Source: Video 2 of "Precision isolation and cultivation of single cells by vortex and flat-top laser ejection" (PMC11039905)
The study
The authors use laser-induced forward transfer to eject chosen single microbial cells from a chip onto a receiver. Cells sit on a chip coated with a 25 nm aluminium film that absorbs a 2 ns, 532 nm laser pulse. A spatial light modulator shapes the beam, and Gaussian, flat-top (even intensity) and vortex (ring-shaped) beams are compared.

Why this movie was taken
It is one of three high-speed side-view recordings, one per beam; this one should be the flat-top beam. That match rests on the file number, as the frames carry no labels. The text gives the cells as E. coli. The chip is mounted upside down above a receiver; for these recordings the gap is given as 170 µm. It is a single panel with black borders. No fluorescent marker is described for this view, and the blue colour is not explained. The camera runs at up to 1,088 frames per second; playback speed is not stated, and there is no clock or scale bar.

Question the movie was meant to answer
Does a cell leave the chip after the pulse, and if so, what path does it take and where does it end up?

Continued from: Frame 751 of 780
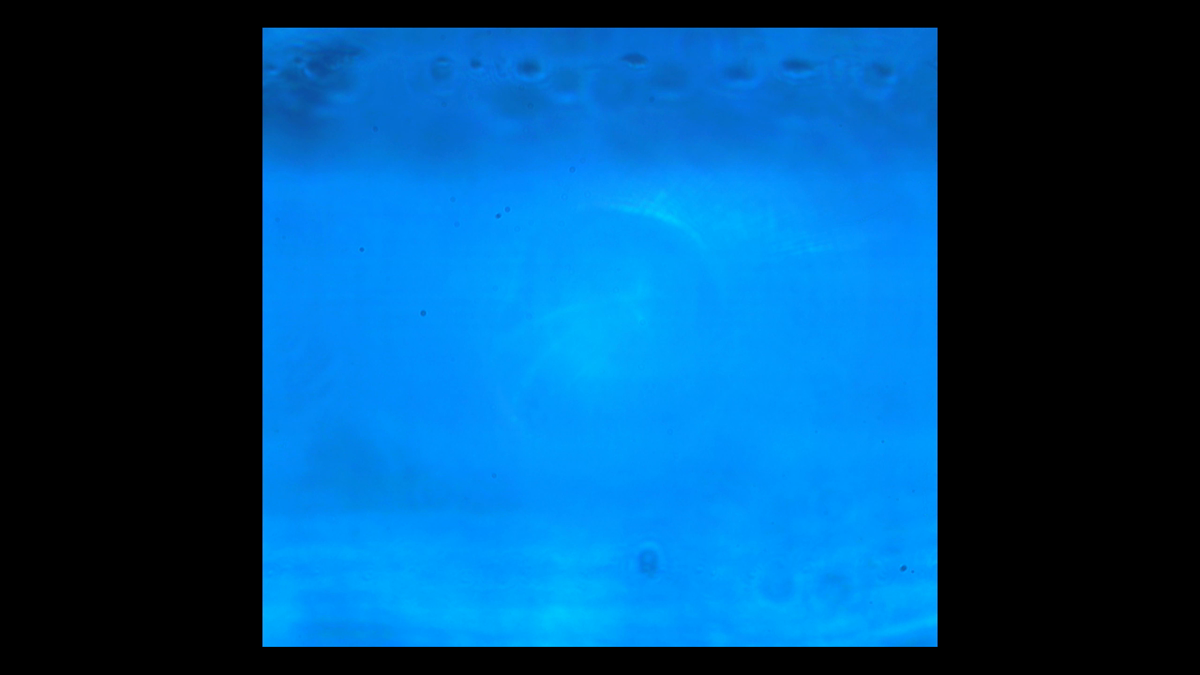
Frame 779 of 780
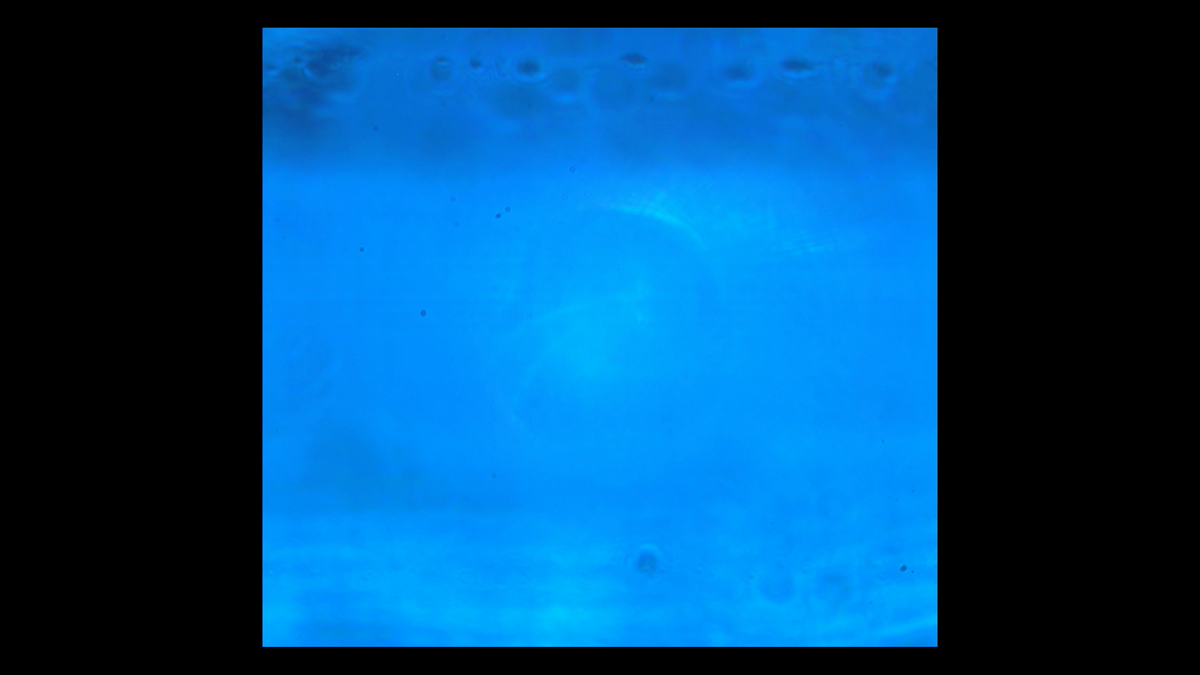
The receiver has probably caught the ejected body. From frame 751 its descent fades step by step, to about 50 µm/s by frame 760 and under 20 µm/s by frame 765, and it is still from about frame 769 to 779. Over the whole interval its outline drops only about 0.7 µm, where the 85 µm/s plateau would have given 2.2 µm, with no rebound. The gradual loss of speed fits air being squeezed from beneath the body, and the stop fits contact, with van der Waals or capillary forces then holding it. Meanwhile the body and its reflection close from a two-lobed shape into one compact, rounded one, whose darkest side shifts between frames 763 and 773, perhaps as the body tips onto the surface. The final still phase may last only about 9 ms, so firm adhesion is likely rather than proven.

The movie therefore answers its question: one body left the chip, lost its launch speed to drag, settled nearly straight for almost 0.7 s at the assumed frame rate and landed gently. It is probably one E. coli or a little more, but neither identity nor survival is shown. The chip shows no further change after the pulse.

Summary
*E. coli* cells adhere to a thin aluminium film on an inverted chip. The laser pulse heats the film, and the resulting push, rather than any response by the cell, breaks adhesion (mechanism from related work on metal-film transfer of yeast in gel [PMC9456252]). One small body leaves between frames 19 and 21 and is already nearly two-thirds of the way across when first seen. In the same step, other sites along the chip change outline and stay changed. Drag takes the launch speed, so from about frame 25 the body settles through what behaves like air.

With 170 µm taken as the distance from the launch spot to the inferred receiver, it sinks at about 95 µm/s at first, up to about 145 µm/s before frame 130, about 100 µm/s until frame 233, then about 85 µm/s. These assume 1,088 frames per second. It passes a blurred receiver edge near frame 539 without stopping. A reflection, which rises as the body falls, marks the landing surface about 18 µm lower. Body and reflection meet at frames 751–765, the descent fades, and the body is still from about frame 769 to 779, almost 0.7 s after release.

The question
Yes: a body leaves the chip, crosses the gap nearly straight and ends on what is probably the receiver, about 16 µm to the side of its starting point, roughly a tenth of the gap. About 9 µm of that came with the launch, which was about 5° off vertical in this view; the rest came as drift. In the two companion recordings the body is first seen about 36° and 22° off vertical, the second time as a close pair. The flat-top launch, if the file order is right, was thus the straightest of the three, but with one recording per beam this cannot credit the beam.

The movie answers release and the slow path clearly, but landing only partly, because the final still phase is brief and the surface is inferred from a reflection. The fast flight falls between sampled frames. Identity is open: the plateau speed suits a single *E. coli*-sized body of about 1.6 µm, but so small a particle should wander sideways by about 1 µm in 40 frames, and this one wanders only about 0.4 µm. With its 4 by 5 µm outline on the chip, blur included, that hints at a larger body, perhaps 3 µm, which would need rising air or a faster true frame rate. Survival is not shown.

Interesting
1. Violent launch, gentle landing. The body covered about 108 µm before drag stopped it. For a body of 1.6–3 µm in air, that implies roughly 4–12 m/s at launch, unless gas from the film carried it, against less than 0.1 mm/s at landing. Injury is therefore likelier at launch; I am moderately sure. Microsecond imaging plus membrane-integrity staining and culture of landed cells would test this.

2. Slowing fall. The main drop in speed is rather abrupt, near frame 130, and a faint lobe beneath the body fades over the same part of the fall. A fading air current or a companion that parts would fit; gradual water loss, hence drying stress, fits less well because the first interval was also slow. Confidence is low. Varying humidity, with inert beads as controls, would separate them.

3. The pulse reached beyond its target. Only one body is seen crossing the gap, and a neighbour about 12 µm away stayed attached, so complete release was local. Yet sites about 30 and 80 µm from the target changed permanently in the same step, whereas in the companion recordings only the target site clearly changed. Shifted residue, moved cells or stray laser light could explain this; the frames do not say. Whether neighbours were injured is unknown; viability stains or a heat-shock reporter on remaining cells, mapped against distance, would show it.

